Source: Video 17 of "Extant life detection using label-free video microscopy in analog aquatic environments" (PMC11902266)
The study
The authors take a field digital holographic microscope (405 nm laser, no stain) to extreme watery and icy sites and ask whether active motion, shape and optical properties can be used to recognise living microbes. Active motion means movement distinct from Brownian motion, fluid flow, or sinking and floating.

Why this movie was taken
It is the example recording for ice from a cave beneath Crater Glacier, Mt. St. Helens, a cold, dark site. The ice was melted at ambient temperature and recorded immediately, with no stimulus described. It is a single greyscale panel reconstructed from holograms; whether it shows amplitude or phase, one focal plane or a projection, is not stated for this file. There are no fluorescent markers. The red circles were added by the authors to show where to look. The number at top left (0 to 74) appears to be a frame number. The instrument records at up to 15 frames per second; the exact interval here is not stated. Scale bar 50 µm.

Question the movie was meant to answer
Do any particles in the freshly melted ice, including those in the circles, move in a way that passive motion would not explain?

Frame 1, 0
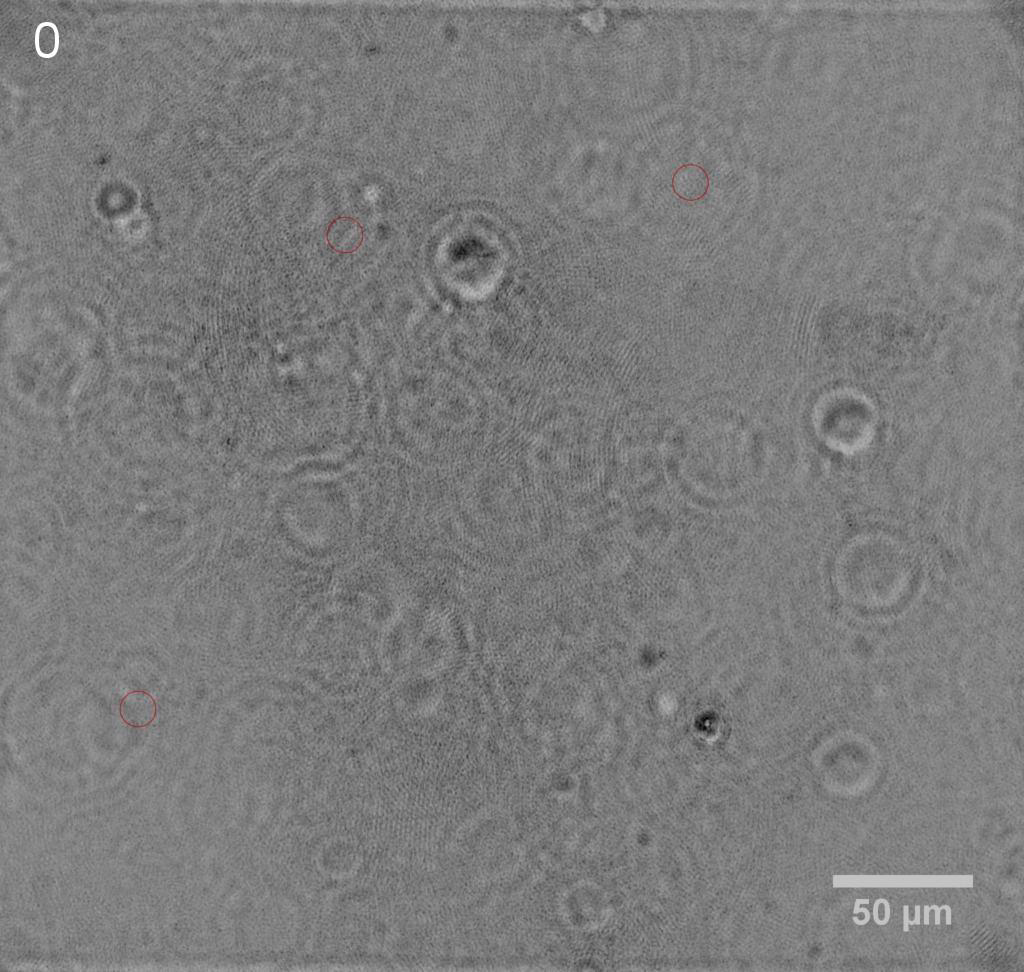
The system is meltwater from glacier-cave ice, probably a sparse mix of microbial cells and mineral or volcanic grains just released from the solid. In ice, cells are largely confined and can swim only in liquid veins or films; melting gives them open water, warmth and perhaps released solutes. Any flagellated bacteria that kept their motors intact and can rebuild their ion gradient could then swim. From other work, such cells typically travel at tens of micrometres per second in runs broken by turns, whereas dead cells and grains of similar size only jitter, drift together with the fluid, sink or rise. The recording therefore asks whether any particle follows a path of its own, without an added stimulus.

At this first moment, the water holds scattered particles at several depths: one compact, strongly contrasting body a few micrometres across lies near focus, while many others appear as ring patterns, whose width reflects defocus rather than cell size. Unstained bacteria differ little from water in refractive index, so they scatter weakly, and no distinct cell stands out inside the three circles, each about 13 µm wide. The large, high-contrast objects could be grains, debris or bigger cells. One frame cannot establish motility or life; displacement relative to these neighbours will be the test.

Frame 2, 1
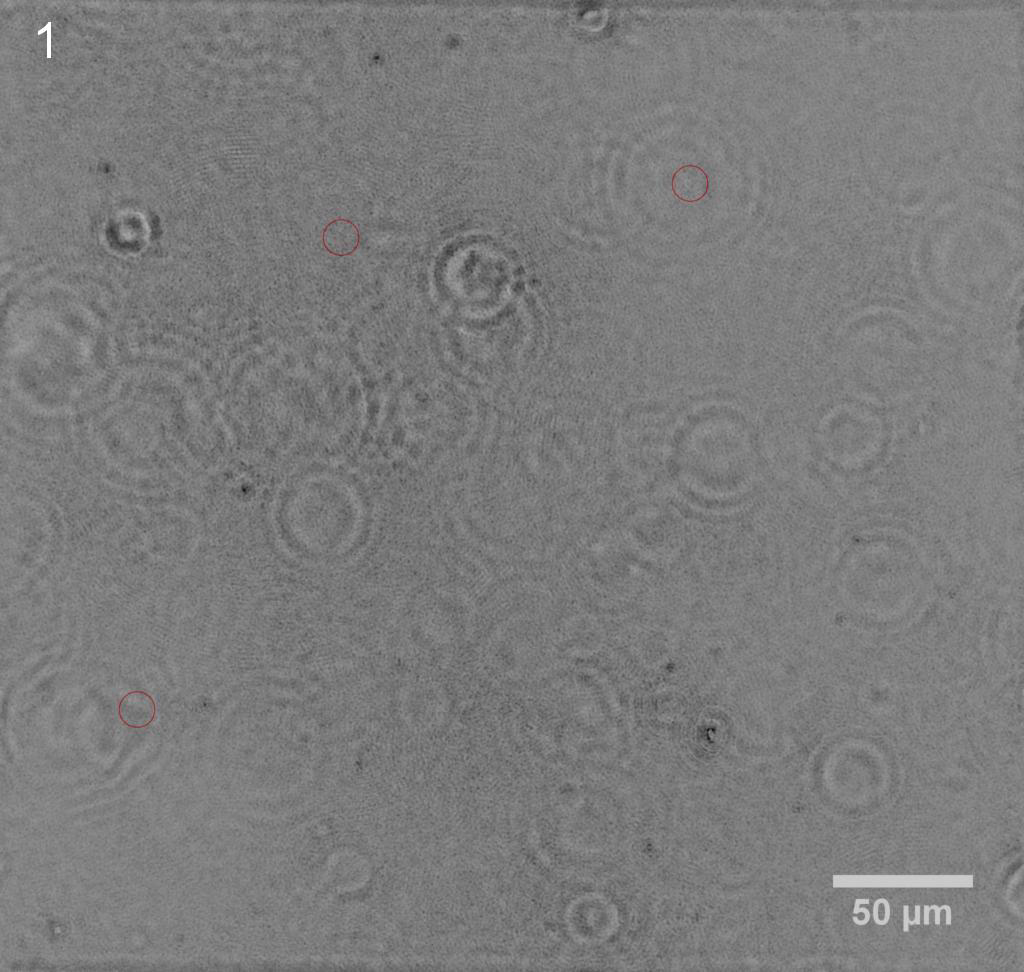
The meltwater is carrying many of its particles together. The compact, strongly scattering body shifts about 4 µm, and several ringed neighbours move roughly 4–6 µm the same way. Such a shared heading and similar displacement fit bulk flow or settling, not independently steered cells. Other ring patterns hardly move, so some particles may be stuck to a chamber wall or lie in slower fluid. Many rings change width and contrast at once, probably from a focus or reconstruction change, so this is not evidence of cells changing shape.

The circles do not follow the drift: two stay nearly in place (under 1 µm) and one shifts a little over 1 µm, mostly across it. If they track cells, those cells are moving differently from the drifting particles, as swimmers would, but attachment or slow near-wall water could also explain this. No cell body is clear inside them, so swimming is not yet demonstrated; a sustained, turning path would be stronger evidence.

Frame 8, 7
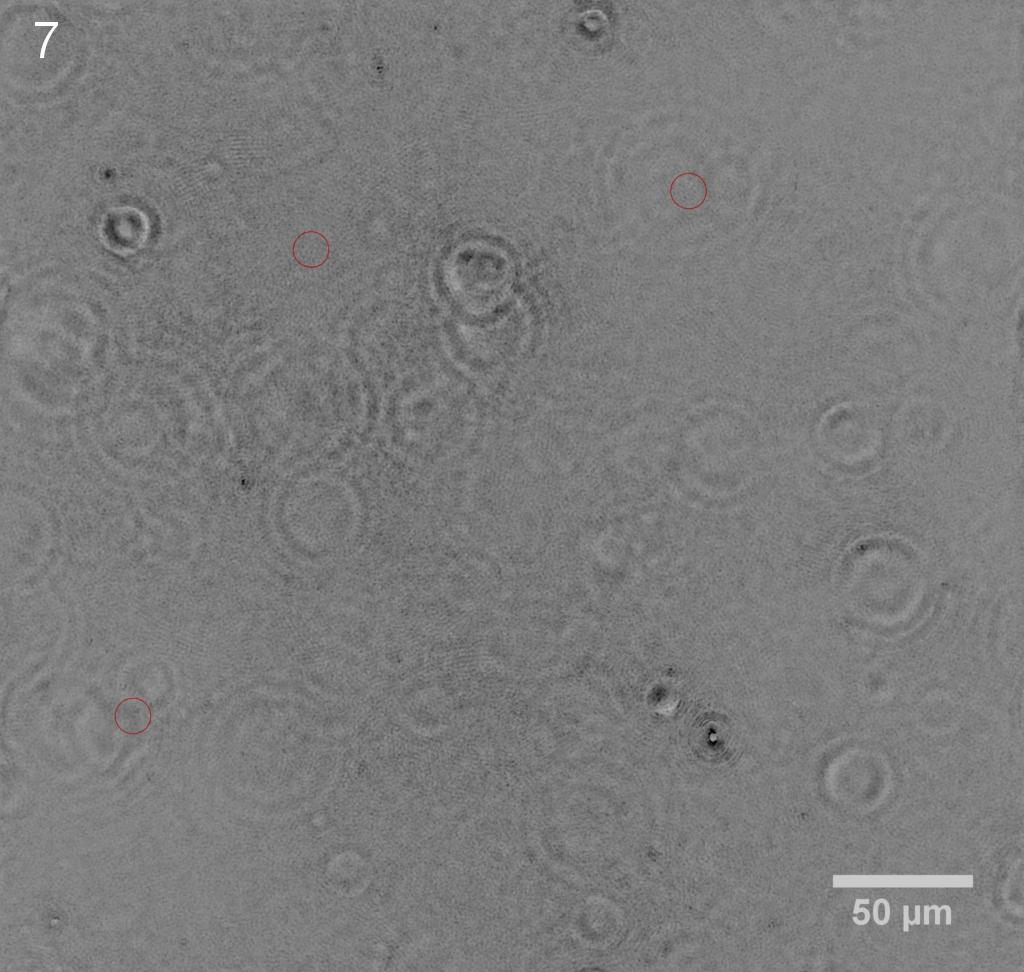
One tracked target now departs from the water around it, as a swimming cell would. The circle to the left of the large ringed body travels about 11 µm along a nearly straight path in six frames, with somewhat longer steps at the end, while most nearby particles shift only 1–3 µm in mixed directions. The earlier shared drift has largely died away, so it was a brief flow or a whole-image shift, and bulk flow now explains this track less well. At the instrument's maximum frame rate, the target would be moving at nearly 30 µm/s, a plausible speed for flagellated bacteria; a slower rate would scale this down.

The other two circles each move under 3 µm in the same direction, close to some dark specks' displacement, so drift or Brownian motion could account for them. No cell body is clear in any circle, so the swimming case rests on the authors' tracking; local flow at another depth remains possible.

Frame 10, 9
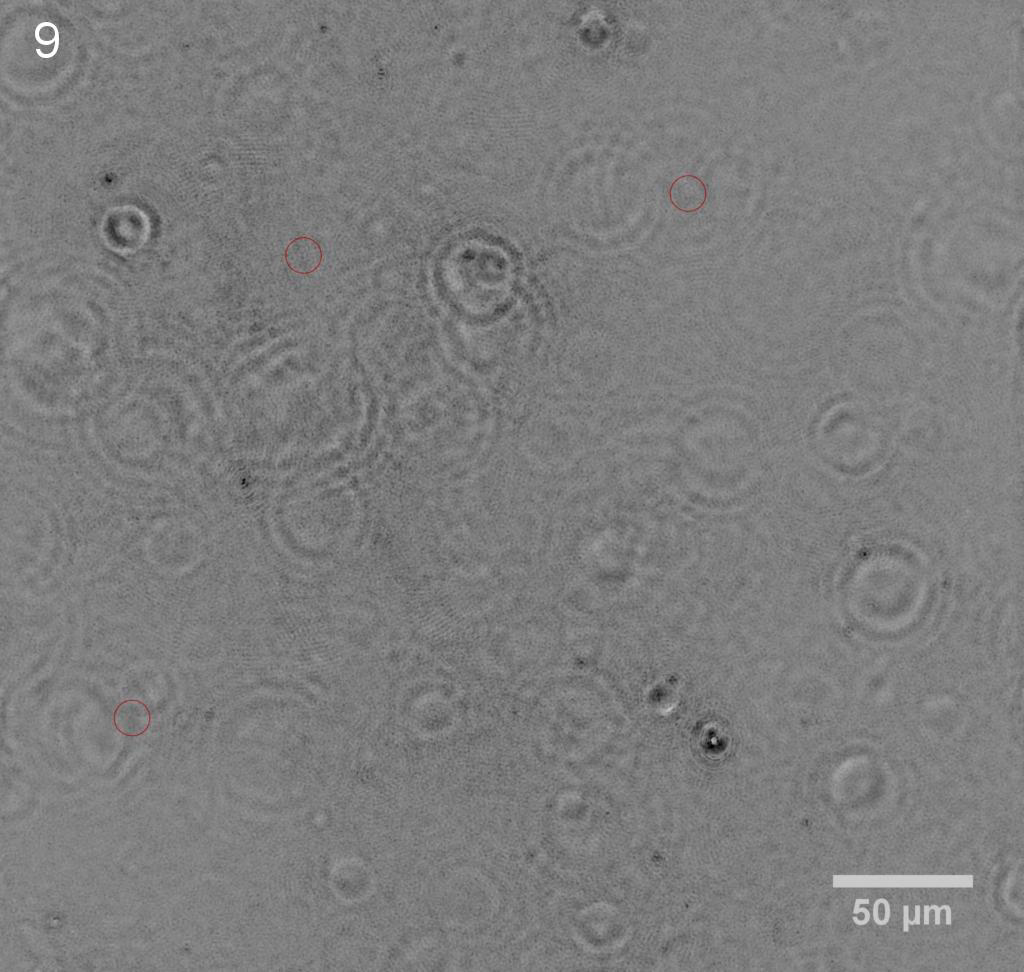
The tracked target left of the large ringed body keeps its pace, as a cell with a working motor would: its circle advances about 3.6 µm in two frames, close to its earlier average. A tiny dark speck shows briefly inside it midway, possibly the cell itself. At this size water stops a body almost instantly once thrust ends, so sustained travel needs continuous propulsion or moving fluid.

Fluid explains part of it. Many free dark specks shift about 1.5–2 µm together, so a weak shared drift persists rather than having nearly died away, while the ringed body near the target hardly moves over these two frames, perhaps because it lies in slower fluid at another depth. Subtracting that drift leaves roughly 3 µm of sideways travel that neighbours do not share. The path bends slightly, but drift or tracking error could cause that.

The other two targets move only about 1 µm, mostly along the drift, so they still give no sign of swimming.

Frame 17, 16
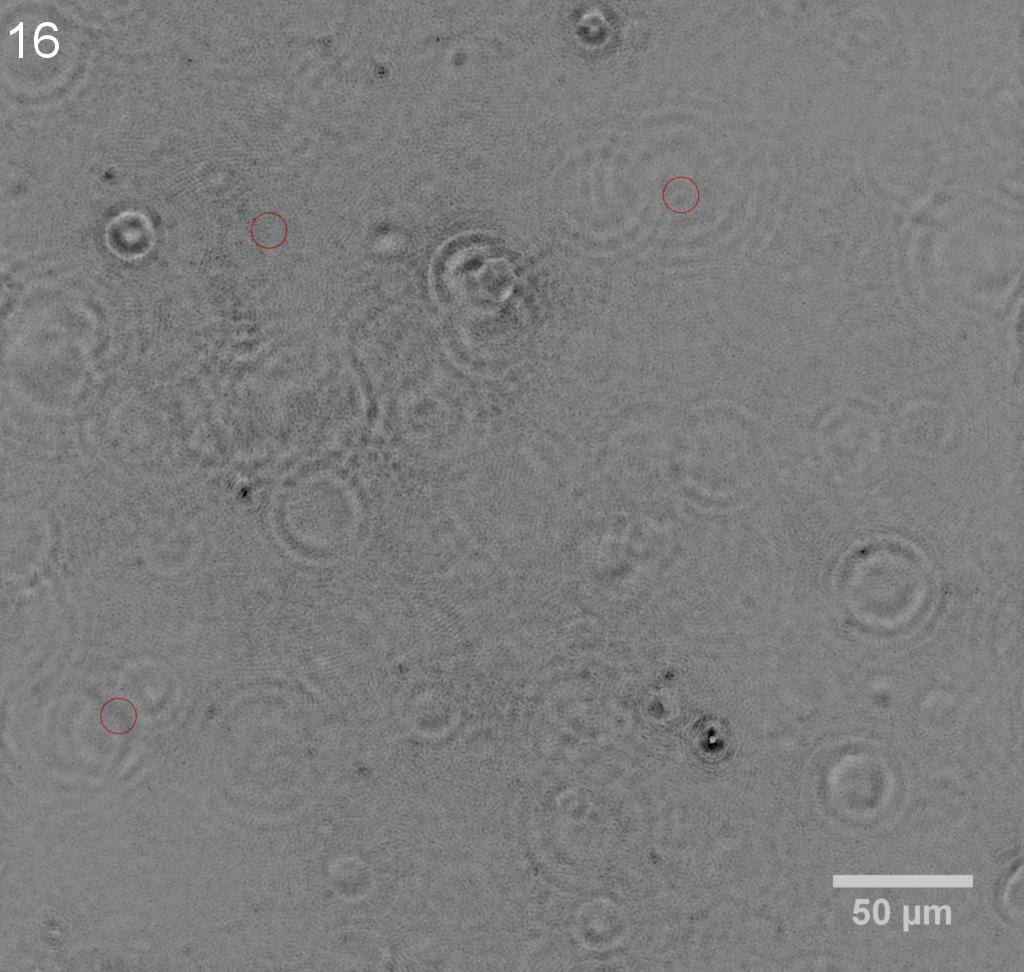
The tracked target left of the large ringed body now turns sharply, as a cell steering itself would. Its circle advances slowly along the old heading for two frames (about 1.5 µm each), then swings by more than 90° and keeps the new course at 2–3 µm per frame. Meanwhile many nearby specks barely move, and a dark speck and a ring body near it move 3–4 µm almost opposite to part of the new course. Uniform flow or settling would not turn one particle alone.

One step needs caution. Between clocks 12 and 13 the circle jumps about 6 µm, more than twice its steps before or after, and the lower-left circle jumps 2.4 µm in the same frame while passive particles shift under 0.5 µm. A brief correction of the tracking could produce both jumps. The new heading then holds for several frames, so the turn is firmer than the burst of speed. Reorientation would fit a flagellated bacterium whose motors change rotation, but flagella are not resolved and the species is unknown.

The target near the lower-left rings also departs, shifting nearly 5 µm while a neighbouring speck stays almost still, but half of that is the single jump, so its motility is only suggested. The third moves under 3 µm and remains ambiguous.

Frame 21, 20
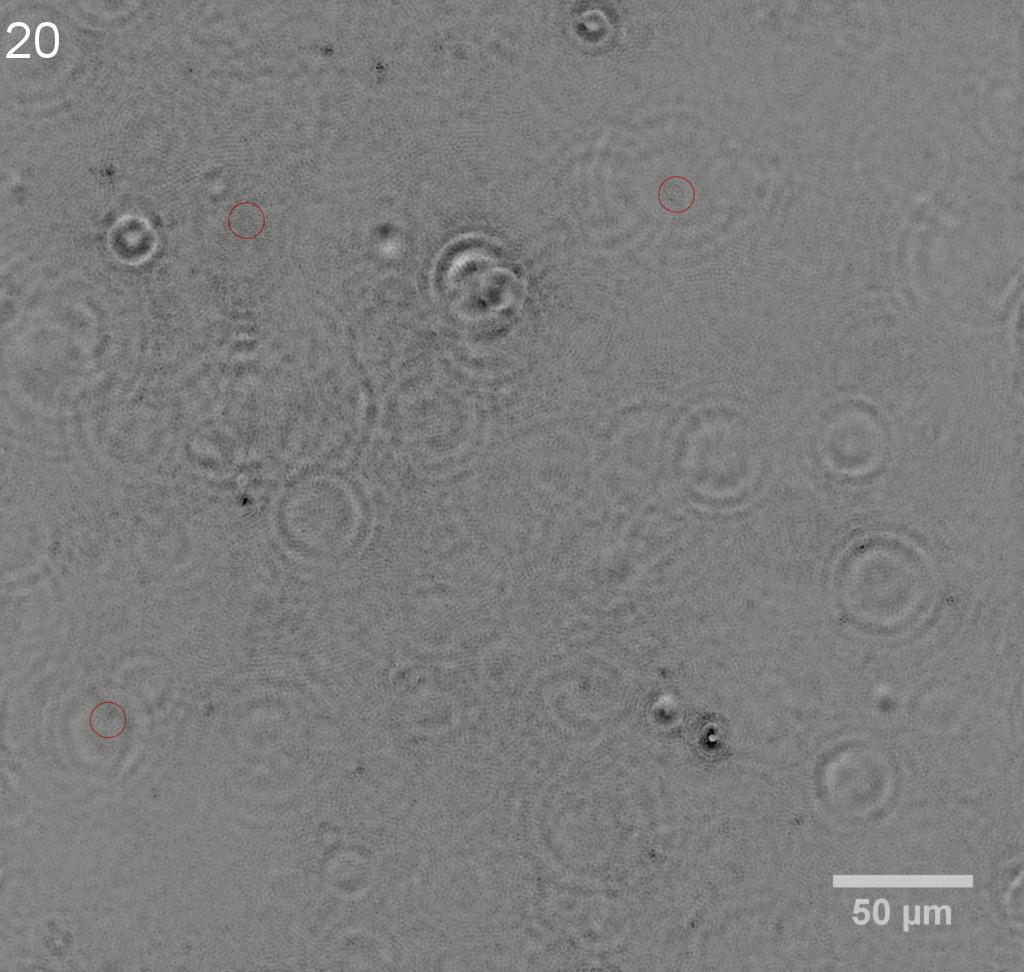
The tracked target left of the large ringed body settles into a steady run after its sharp turn, as a flagellated cell would once it resumes forward thrust. Its circle covers about 9 µm in four frames, in even steps near 2.2 µm, bending slightly after the first and then holding its heading. Brownian motion would scramble the direction between steps. The nearby water does not share this course: several dark specks shift only about 1 µm, while others and the neighbouring ringed body move 1.5–3 µm mostly at right angles to it. Those opposed shifts suggest slow flow that differs with depth, so a local current is weakened but not excluded.

The lower-left target also keeps going, about 4 µm in roughly equal small steps, while the closest free speck shifts under 1 µm. A slower swimmer now fits better than jitter. The third moves only about 1.5 µm and remains ambiguous. Faint marks inside the circles are too weak to show a cell body or flagella.

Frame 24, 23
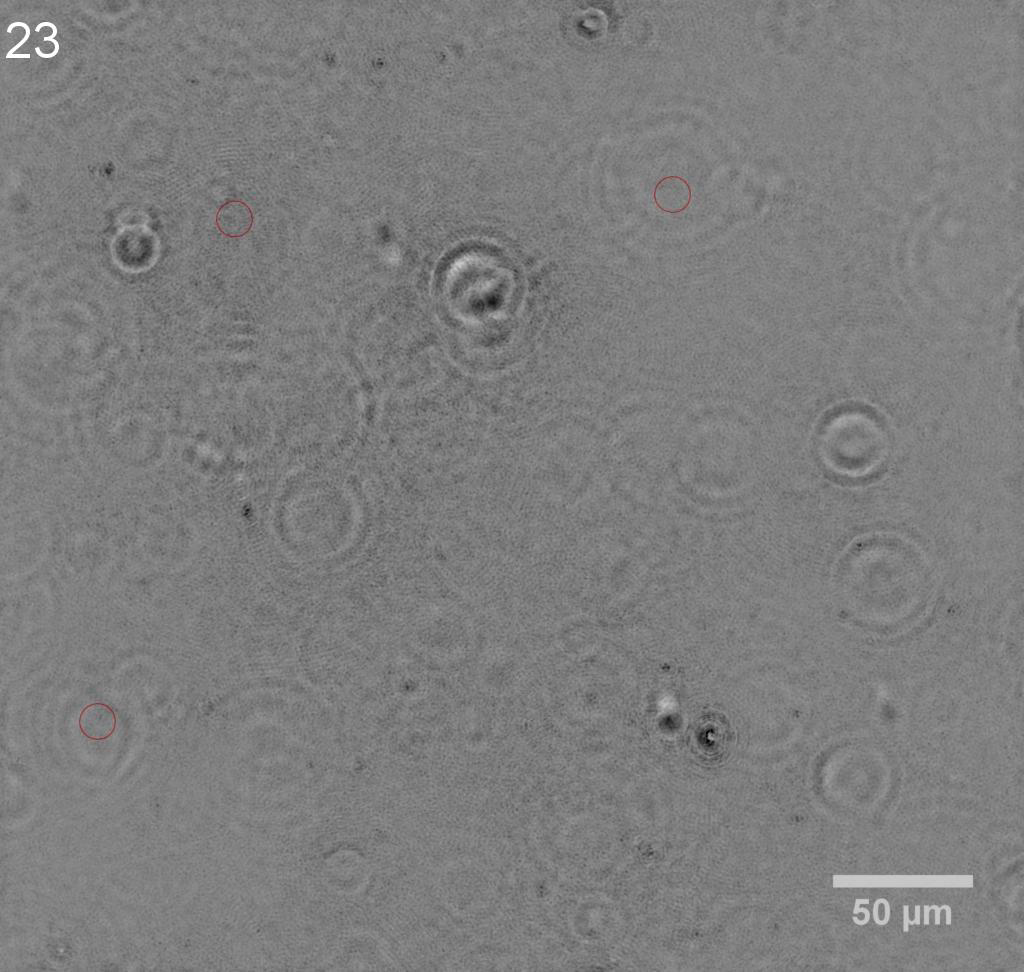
Two tracked targets keep travelling as swimming cells would. The one left of the large ringed body holds a nearly straight course but slows, making even steps near 1.5 µm rather than 2.2. The lower-left target covers about 4 µm in three similar steps, slightly faster than before, while the closest dark specks shift under 0.5 µm. At the maximum frame rate, Brownian motion would typically move a micrometre-sized cell only a few tenths of a micrometre per frame, without keeping its heading. Reduced thrust, drag near a wall or travel partly in depth could explain the first target's slowing.

The small ringed body beside it and a dark speck farther below each shift about 3.5 µm at roughly right angles to its course, probably sinking or carried by slow flow. That ringed body is therefore free in the water.

The third target moves only about 1.5 µm and stays ambiguous. All three share a heading, so local flow at their depth remains possible.

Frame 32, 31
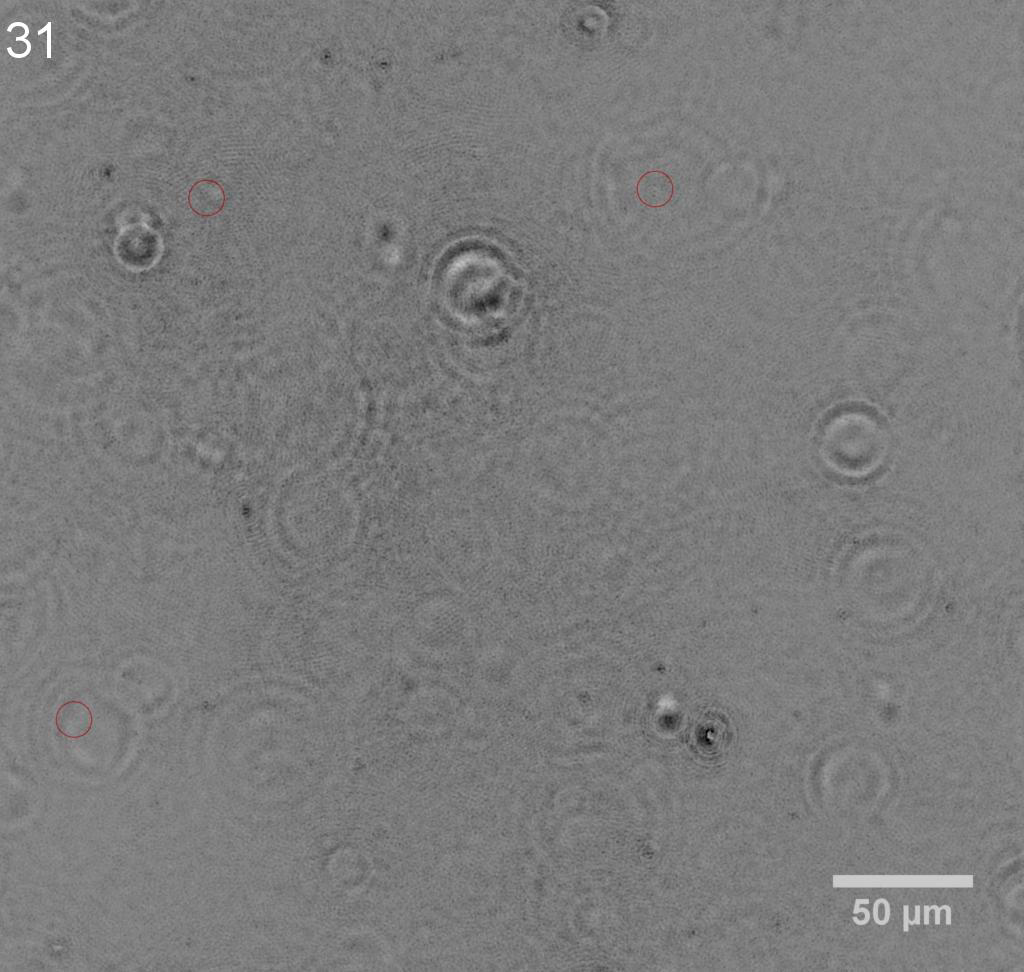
All three tracked targets now hold sustained runs, as cells under continuous flagellar thrust would. Over eight frames the one left of the large ringed body covers about 12 µm, the lower-left one about 8 µm and the third about 6.5 µm, each in fairly even steps without a sharp turn. At the maximum frame rate these would be roughly 23, 16 and 12 µm/s, all plausible for swimming bacteria. The third target, which I kept calling ambiguous, now travels too far and too straight for Brownian jitter at that rate.

Most dark specks and in-focus bodies shift under 1–2 µm, and the small ringed body beside the first target moves about 1 µm partly against its course, so drift of the whole sample cannot carry the three. Their headings spread over about 30° and their speeds differ nearly twofold, which fits independent swimmers. They still lean the same general way, however, so sheared flow at their depth, or a shared directional response, cannot be ruled out.

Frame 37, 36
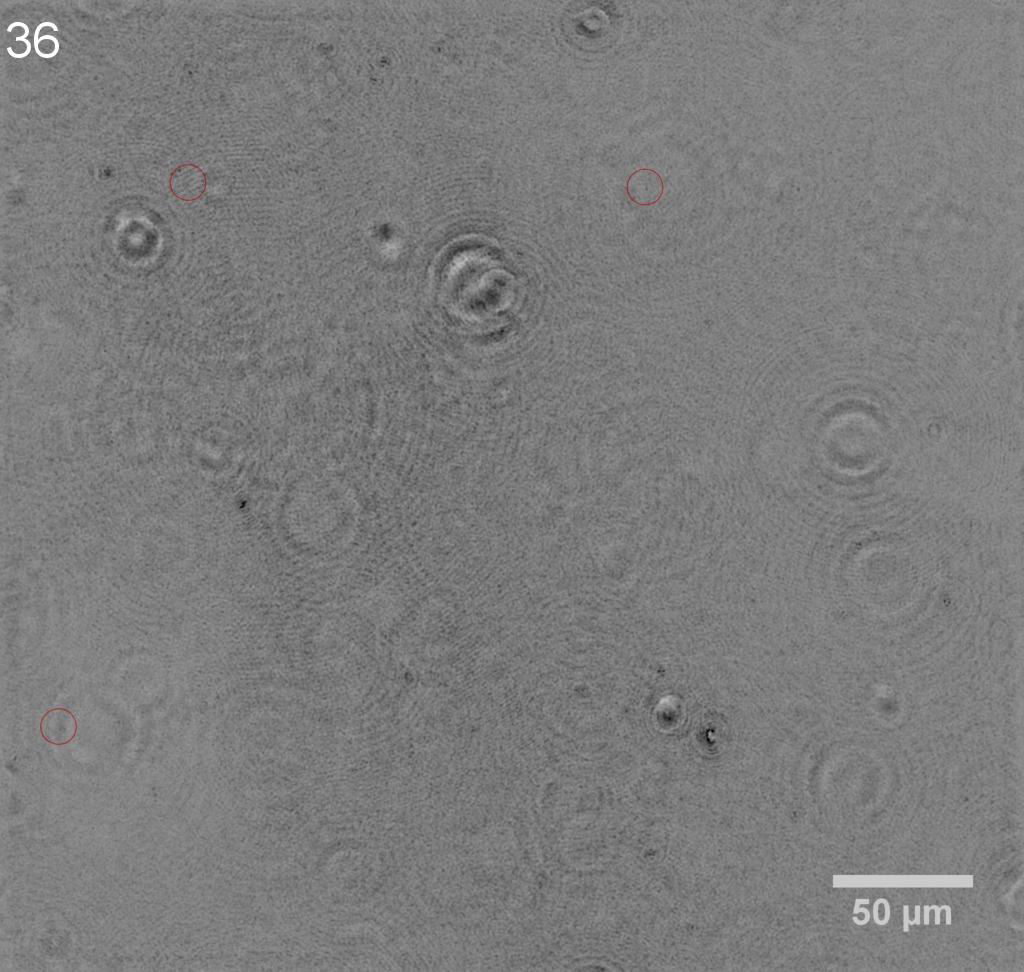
The three tracked targets continue their runs, as cells with steadily working motors would, and their headings now fan out. Over five frames the one left of the large ringed body covers about 8.5 µm, the lower-left one about 6 µm and the third about 4 µm, in even steps without pauses or turns. Each keeps its own pace (close to 1.8, 1.3 and 0.7 µm per frame), as separate cells differing in thrust, size or angle to the focal plane might.

Their courses now spread over roughly 65°, wider than the 30° I noted before, so a single uniform stream explains them less well. Several dark specks shift 2–3 µm in another shared direction, while others barely move. That drift could help the first target slightly but opposes part of the lower-left one's course. All three still share a sideways component, so diverging flow at their depth remains possible. A dark smudge shows inside the lower-left circle, but it stays in place on the rim of a neighbouring ring as the circle passes over it, so it is probably not the cell.

